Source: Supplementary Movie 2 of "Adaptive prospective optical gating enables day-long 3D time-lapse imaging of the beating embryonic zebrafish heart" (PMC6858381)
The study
The authors develop software that analyses brightfield images of the beating heart in real time and triggers fluorescence imaging at one chosen phase of the heartbeat, for long 3D time-lapse on a light sheet microscope.

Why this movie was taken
It compares two ways of choosing the frame at the target phase, side by side. Left, "Prospective Only": frames are matched to a reference heartbeat recorded at the start. Right, "Hybrid" (apparently the authors' adaptive method): the reference heartbeat is regularly renewed and aligned to earlier ones. Images are brightfield of a live zebrafish embryo; the colour is not a fluorescent marker but codes the phase difference between the frame shown and the mean frame chosen by human experts (no colour key is given). The fish is probably the flk1:mCherry embryo of Figure 3, imaged from 48 hours post-fertilization, but the caption does not say so outright. Printed clock: 0 to 1112 min, about 7.5 min per frame if evenly spaced. Scale bar 30 µm.

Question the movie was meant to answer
How does the heartbeat phase of the frames chosen by each method compare with the human choice over many hours?

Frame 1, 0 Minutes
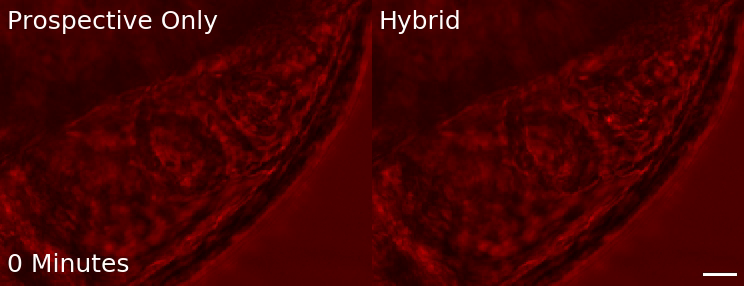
The heart of a living zebrafish embryo, probably about two days old, is pumping blood inside its pericardial sac. At this age the zebrafish heart is a looped tube: pacemaker cells at the inflow trigger the atrium, conduction slows at the atrioventricular canal, and the ventricle then contracts. Each cycle takes roughly half a second or less, as calcium release shortens the cardiomyocytes and squeezes the endocardium-lined lumen. Here, refraction by unlabelled tissue outlines the curved body wall, a rounded, dark-rimmed profile that is probably a chamber wall around its lumen, and mottled contents beside it that are probably blood cells. I cannot assign atrium and ventricle with confidence.

One still cannot show contraction, but it samples one phase of a beat. The chamber profile is nearly the same in both panels, with small differences in the granular tissue beside it, and the phase coding is similar. Both methods therefore start at a similar offset from the human choice, though without a key its size is unknown.

Over 18.5 hours the heart will probably grow, remodel and change its rhythm. The experiment asks whether a fixed reference beat can still identify the same mechanical state, or whether the reference must be renewed as the heart develops.

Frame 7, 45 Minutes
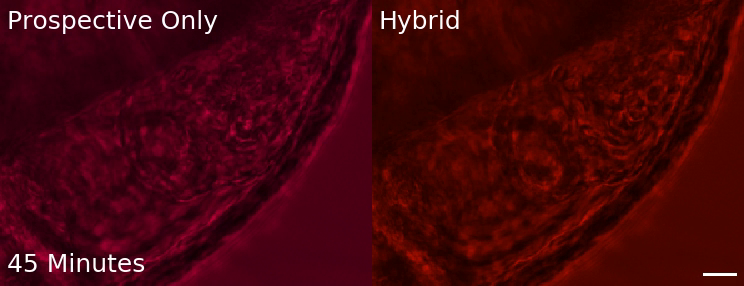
The heart has beaten several thousand times in these 45 minutes, assuming two to three beats per second, yet its gross form is unchanged. The rounded chamber keeps its shape while it and the body wall slide together by about 7–10 µm, roughly one blood cell. A shared shift suggests that the embryo moved or settled; it does not suggest growth or looping. The mottled texture beside the chamber differs at every time point, as expected if blood cells are redistributed on each beat.

The sampled phases have separated within the first 8 minutes. The phase code shifts one way for the fixed reference and the opposite way for the renewed one, but both fluctuate and partly return, so this is not yet steady drift. Beat-to-beat variation in contraction timing and matching error could both contribute.

In the Hybrid view, a small ring stands out inside the chamber at 38 and 45 minutes. It may be the endocardial lining around a narrowed lumen, or packed blood cells; a slightly different contraction phase or focal plane could expose either.

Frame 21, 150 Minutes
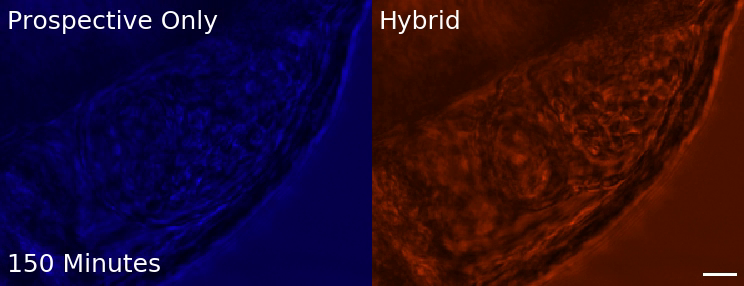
The heart keeps cycling between a contracted and a filled chamber, and the fixed reference now jumps between those states while Hybrid holds one. With the fixed reference, the chamber is still compact at 60 minutes. At 75 and 83 minutes its wall lies much further out around a lumen holding mottled material, probably blood cells. The chamber is compact again at 90, 105 and 120 minutes, in between at 98, and wide at 113 and from 128 to 150. This looks like relaxation and filling. Growth is ruled out by the returns, and by the small Hybrid chamber: the body wall matches in both panels at every time, so this is the same heart.

The fixed reference's phase code jumps along with the chamber from 75 minutes, so it has lost its match abruptly and intermittently; it has not drifted smoothly. The wide samples fall on both sides of Hybrid's code. Hybrid's code stays in a narrow range. Gross anatomy has barely changed, but heart and body wall together have slid about 9 µm further, so changed position, rhythm or wall motion could each mislead an old reference.

The inner ring recurs in most Hybrid frames, which favours a repeatable contracted state, probably a narrowed lumen or the blood left in it, over a chance change of focus.

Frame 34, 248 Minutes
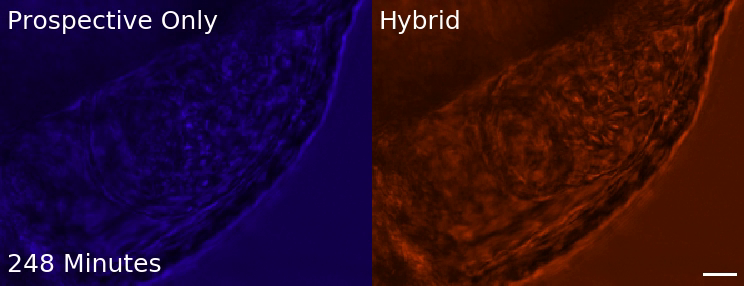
The chamber keeps filling and emptying on every beat, and the fixed reference now catches different points of that stroke, all within its wide half. The wall is furthest out at 180 and 195 minutes, around a lumen crowded with probable blood cells, so this is likely close to full relaxation. At 218 and 248 minutes the wall lies slightly further in, and the space just inside it looks smoother, which suggests a less filled state. Stills cannot show whether it was filling or emptying. Wall position changes along with the phase code, so the code reflects real differences in mechanical state. The reversals argue against growth.

The Hybrid chamber stays contracted around its inner ring, and its phase code shifts only slightly and returns. Beside it, the neighbouring region is packed with granular cells, probably blood. This would fit one chamber filling while the other empties, as atrium and ventricle do, although I still cannot name them firmly. The chambers keep their form while heart and body wall slide about 7 µm further, so the fixed reference's errors need no large remodelling, though an old reference may match a displaced heart less well.

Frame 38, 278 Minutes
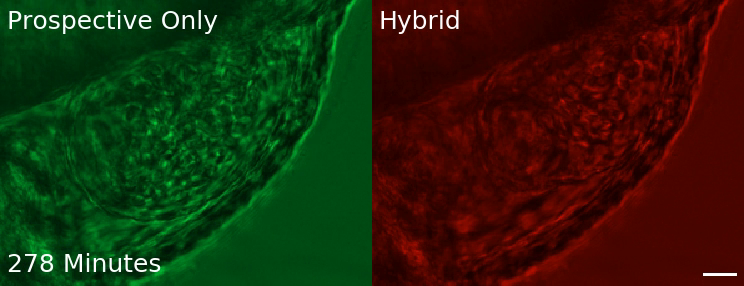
The heart keeps its form and rhythmic stroke, while the fixed reference lands on a different part of that stroke from one time point to the next. At 256 minutes the chamber wall lies further in than at 248, at 263 and 271 it sits at an intermediate position, and by 278 it is furthest out, bowed around a lumen crowded with probable blood cells. With roughly a thousand beats between time points, these are separate samples of the cycle, not one slow filling.

Wall position and phase code again change together: when the wall is furthest in, the code lies closest to Hybrid's, and the most filled state has a distinctly different code. The intermediate states may therefore belong to one limb of the stroke, although stills cannot tell ejection from filling.

The body wall moves about 6 µm inward in these 30 minutes, faster than before and equally in both panels, so the embryo is probably shifting or settling.

The Hybrid chamber stays compact; its code alternates between neighbouring values around a level slightly displaced from that before 248 minutes. Its inner ring is clear at 263 and 271 but fainter at 278, perhaps through a slight difference in phase or focus. Blood cells still pack the neighbouring region.

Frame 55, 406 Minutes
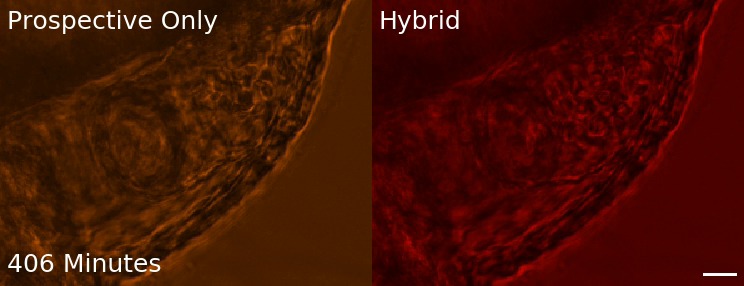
The heart still runs the same stroke between a filled and a contracted chamber, and the fixed reference now samples almost the whole range. Its chamber is wide and crowded with probable blood cells at 301, 346 and 383 minutes, intermediate at 323, and compact at 361 and 406. The return to the contracted state means that the mismatch comes and goes, and that growth has not enlarged the chamber.

At 406 minutes the fixed-reference chamber shows a clear inner ring inside a thick, darker wall, while rounded cells pack the neighbouring region. The ring's appearance in a second set of frames, with a code near Hybrid's, strengthens the reading of a squeezed lumen. The surrounding band is probably shortened, thickened myocardium plus any remaining cardiac jelly.

The 323-minute sample has a code unlike either extreme, so it may come from a different limb of the stroke than earlier intermediates. Hybrid stays compact, its code fluctuating narrowly without lasting drift. The body wall's inward slide continues for about 6 µm until roughly 340 minutes and then almost stops. The fixed reference returns to the contracted state several times after that, but never stays there.

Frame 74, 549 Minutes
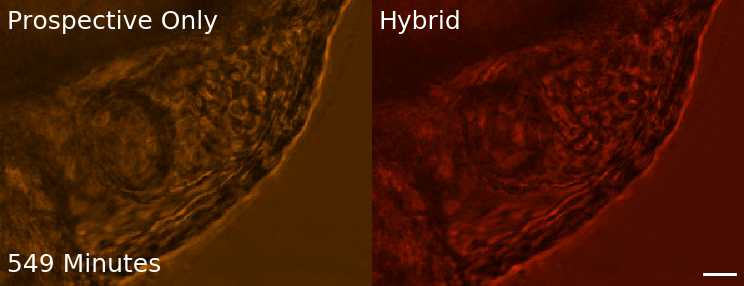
The heart keeps up its regular stroke, and blood seems to shift between the two neighbouring regions. The fixed reference catches both ends of it. At 428 and 504 minutes its chamber is wide and probable blood cells fill much of it, with no clear boundary from the region beside it. At 451, 481 and 549 minutes the chamber is compact, its inner ring enclosed by a thick dark wall, and rounded cells pack the neighbouring region outside. This supports one region filling as the other empties, as atrium and ventricle would.

At 526 minutes the wall lies between these extremes and the phase code matches neither. Cells spread across the usual boundary, so this may be blood in transit, on a limb of the stroke I cannot identify.

Hybrid stays compact throughout, its code fluctuating narrowly. The repeated return to nearly the same contracted shape after nine hours argues that the heart's mechanics are largely preserved, and that the fixed reference's matching is failing intermittently.

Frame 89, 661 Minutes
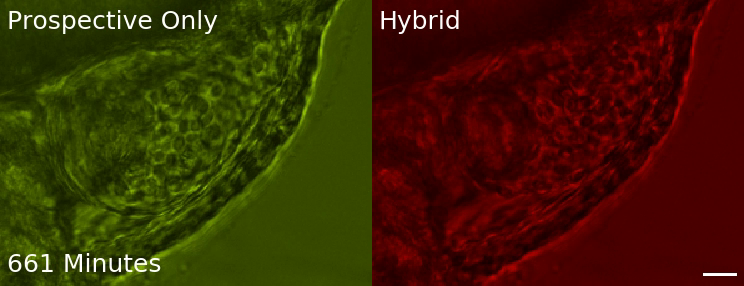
The heart keeps its full stroke, and the fixed reference now samples enough of it to suggest two different routes between contraction and filling. Its chamber is compact at 549 and 624 minutes, wide and crowded with probable blood cells at 571 and 646, and in between at 586 and 601, where the wall is less distinct. If the phase code is cyclic, those intermediates lie on the opposite side of the filled state from 661.

At 661 minutes the wall is already far out, but the lumen beside it looks smooth, and distinct rounded cells occupy only the side facing the neighbouring region. This could be early filling, with myocardium relaxing as blood enters from next door; if so, 586 and 601 may be emptying. A still cannot rule out the reverse, or a local difference in focus.

Hybrid stays compact. Its code shifts noticeably at 624, with the inner ring clear, then returns, so the renewed reference wavers without losing the contracted state.

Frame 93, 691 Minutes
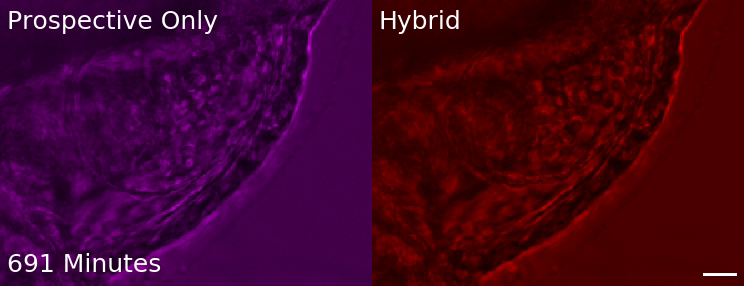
The heart keeps cycling between filled and contracted states, but the fixed reference now catches both sides of the stroke within half an hour. At 661 and 684 minutes its chamber wall lies far out, with probable blood cells spread between the chamber and the neighbouring region, and at 669 it lies slightly further in. At 676 and 691 the wall is faint. The chamber looks smooth and probable blood cells crowd the side next to it. If the phase code is cyclic, these two samples lie on the other side of Hybrid's phase from the other three. That fits the two limbs of the stroke, although I still cannot say which is filling.

The smooth lumen therefore appears at very different phases, so my reading of it as early filling at 661 is weaker. Focus or sparse blood could also produce it.

Hybrid stays compact, its code shifting slightly from 669 to 684 and returning by 691. Between 684 and 691 minutes the body wall steps about 7 µm inward in both panels, probably because the embryo moved or its body wall changed shape. Hybrid keeps its phase across this step.

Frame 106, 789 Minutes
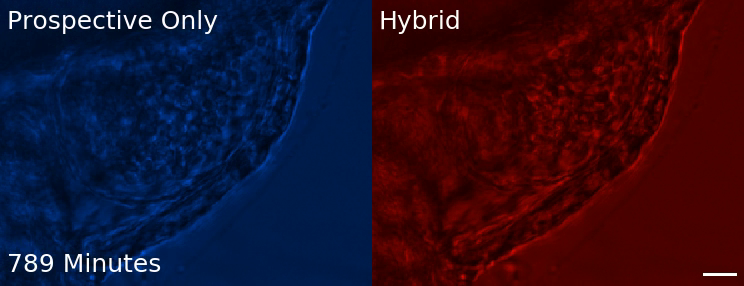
The heart completes its full stroke as before, and within 100 minutes the fixed reference has sampled nearly all of it. Arranged by phase code, assuming it is cyclic, these samples form one loop. The chamber is compact at 759, its inner ring inside a thick dark wall; the wall lies slightly further out at 706, further still at 721 and near its widest at 736, then steps back through 774, 789 and 691. Relaxation and contraction of the myocardium would produce this loop, although its direction is unknown. At 706 and 721 probable blood cells sit mainly on the side facing the neighbouring region, with a smoother lumen behind, as if crossing between chambers.

Hybrid stays compact; its code shifts at 706 and 721, but it alternates in this way at almost every time point.

The body surface stays where the step at 691 minutes left it, moving by no more than about 1–2 µm in either panel, so that step was a lasting change of posture or body-wall shape. The fixed reference goes on scattering while the embryo is nearly still, so continuing displacement is not needed to keep it mismatched.

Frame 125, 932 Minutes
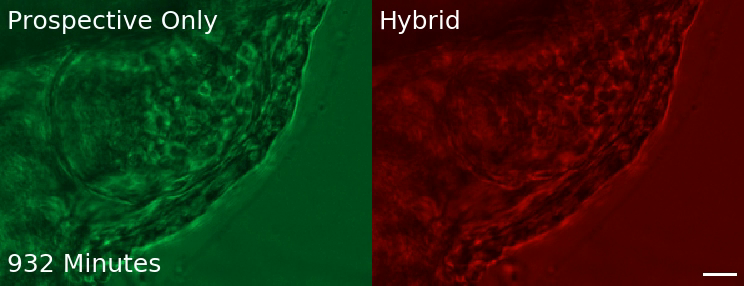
The heart still drives its chamber through a full stroke, and the wall appears to thin as the chamber widens. Taken in phase-code order rather than clock order, the fixed reference's samples at 812 and 857 minutes show a compact chamber with an inner ring in a thick dark wall. At 909 the wall has moved outward, and at 887 and 932 it is a thin curved line near its widest. Cardiomyocytes that lengthen as they relax would thin the wall this way. The samples at 789 and 834, with fainter walls, continue the same loop toward Hybrid's phase, so it still holds.

The loop seems to have shifted against the code, however. At 864 and 902 the chamber is still compact at nearly the code at which it was already widened at 75 minutes. Either the contracted part of the beat has moved or lengthened, or the human target has moved within the beat.

At 932 distinct blood cells, probably erythrocytes, crowd the side facing the neighbouring region, while the far lumen is smooth; at 887 cells spread more widely. Uneven mixing of incoming blood could explain this, as could focus.

Hybrid's code stays narrow, with small shifts in opposite directions at 834 and 887. The body surface shows no further clear shift.

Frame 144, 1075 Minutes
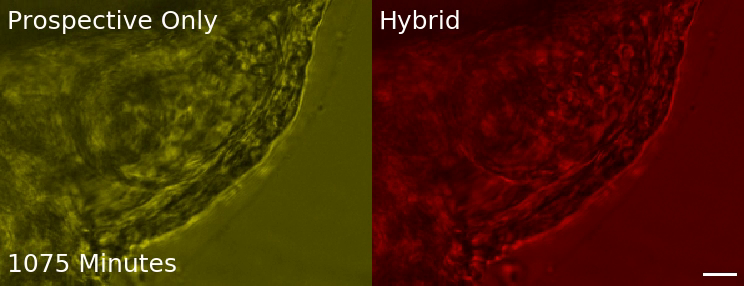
The heart keeps its full stroke after about 18 hours, but the contracted chamber is getting harder to see. In phase-code order, the fixed reference catches a fairly compact chamber at 954 minutes, the wall slightly further out at 1030, further still at 1007 and widest at 932, with a mostly traceable wall and distinct blood cells. On the return side, at 1052, 977 and 1075, wall and blood cells look smeared while the body surface stays sharp.

Fast movement of the heart during the exposure could smear it, but it does not explain the whole pattern: at 984, on the same side of the stroke, the wall is traceable, and between 827 and 902 minutes similar codes showed a sharp, thick wall. Fewer blood cells in a contracted chamber, a slightly different focal plane or thicker overlying tissue would also lower the contrast. The smearing therefore cannot tell ejection from filling.

Hybrid's code shifts slightly at 977 and 1030 and returns. By about 1030, however, its outer wall appears further out than at 819 and blood cells crowd inside the arc, so a nearly constant code no longer means an equally contracted chamber.

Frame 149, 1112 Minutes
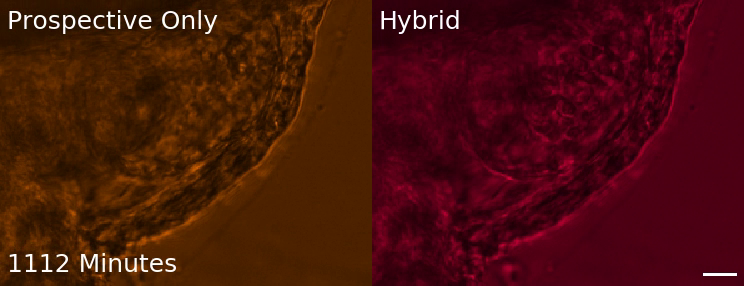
The heart is probably still beating at the end of the movie, because the fixed reference keeps catching different mechanical states. Five of its six samples (1075, 1090, 1097, 1105 and 1112 minutes) have codes on one side of the stroke, with an indistinct wall and blood cells. At 1082 the code is on the other side, with a traceable wall and distinct cells. A sharp view minutes from the indistinct ones argues against lasting defocus of the whole heart. Faster wall movement at those phases, or a contracted chamber holding few cells under thicker tissue, could each explain the difference.

Hybrid's code shifts slightly from 1097 and stays there, continuing a slow displacement to the opposite side of its early values. Its wall at 1112 is a clear arc about as far out as the fixed reference's at 1082, cells fill the space inside it, and the inner ring is not evident. Hybrid's sample is therefore no longer the tightly contracted chamber of the first hours, although its code has moved little.

Overall, chamber form and stroke persist for 18.5 hours. The renewed reference keeps a narrow offset from the human choice, while the fixed reference scatters across the cycle.

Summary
The embryonic zebrafish heart moves blood by cyclic contraction. In general, calcium release shortens cardiomyocytes, narrowing the endocardium-lined lumen; relaxation lets it refill. In other zebrafish embryos the rate rises from about 137 to 171 beats per minute between 48 and 72 hours (PMC13262856). These stills show two main mechanical states: a compact chamber, about 85 µm across with a thick wall and inner ring (fixed reference, 406, 549 and 759 minutes), and a wide, thin-walled chamber (180–195 and 932 minutes). When one chamber is compact, probable blood cells pack the region beside it, consistent with atrium and ventricle alternating, although I cannot name them firmly. Both states recur, so beating probably persisted for about 18.5 hours.

Heart and body wall slid together by roughly 40–50 µm. The slide was gradual from the start, fastest between about 250 and 340 minutes, stepped about 7 µm at 691, and then almost stopped. Because they moved together, a change of posture or settling of the embryo is more likely than looping alone. Late in the movie the Hybrid chamber is less tightly contracted than at first.

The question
The movie answers clearly for relative consistency, but not for the size of the error. Both methods start with the same code. The fixed reference separates slightly within 8 minutes, samples a widened chamber by 75, and then scatters around the whole code; about nine in ten of its later samples lie outside Hybrid's range. It returns near the starting code at times (90, 120, 391–398, 511, 812 and 947 minutes). Hybrid stays within about a tenth of the code's full turn throughout. It alternates between two nearby values at successive time points and shifts slowly from one side of the starting code to the other. Chamber shape supports this independently until late, when Hybrid's wall lies further out. If one full turn of the code is one beat, Hybrid stays within about a tenth of a beat, but without a key I cannot confirm that.

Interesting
1. The fixed reference fails abruptly at about 75 minutes, after the heart has slid only about 9 µm, roughly one blood cell. It goes on failing after 700 minutes, when the embryo is nearly still. The authors' caption attributes the loss to changes in brightfield features; position, rhythm and wall motion could each contribute. Confidence in the timing is high and in the cause low. Replaying the recorded beats with the slide digitally removed would separate them.

2. The contracted state moves relative to the code. At nearly the same code the chamber is widened at 75 minutes but compact at 864 and 902. The beat's timing may have changed as the heart matured, or the experts' target may have moved within the beat. Agreement with human choice is therefore not proof of a fixed mechanical state. Confidence is moderate; chamber area measured through whole beats at several hours would test it.

3. Contracted chambers look indistinct after about 975 minutes although similar codes gave sharp walls at 549 and 827–902. Wall speed, tissue thickness, few blood cells and focus are all possible; confidence in any is low. Shorter exposures, focal stacks and labelled myocardium would distinguish them.

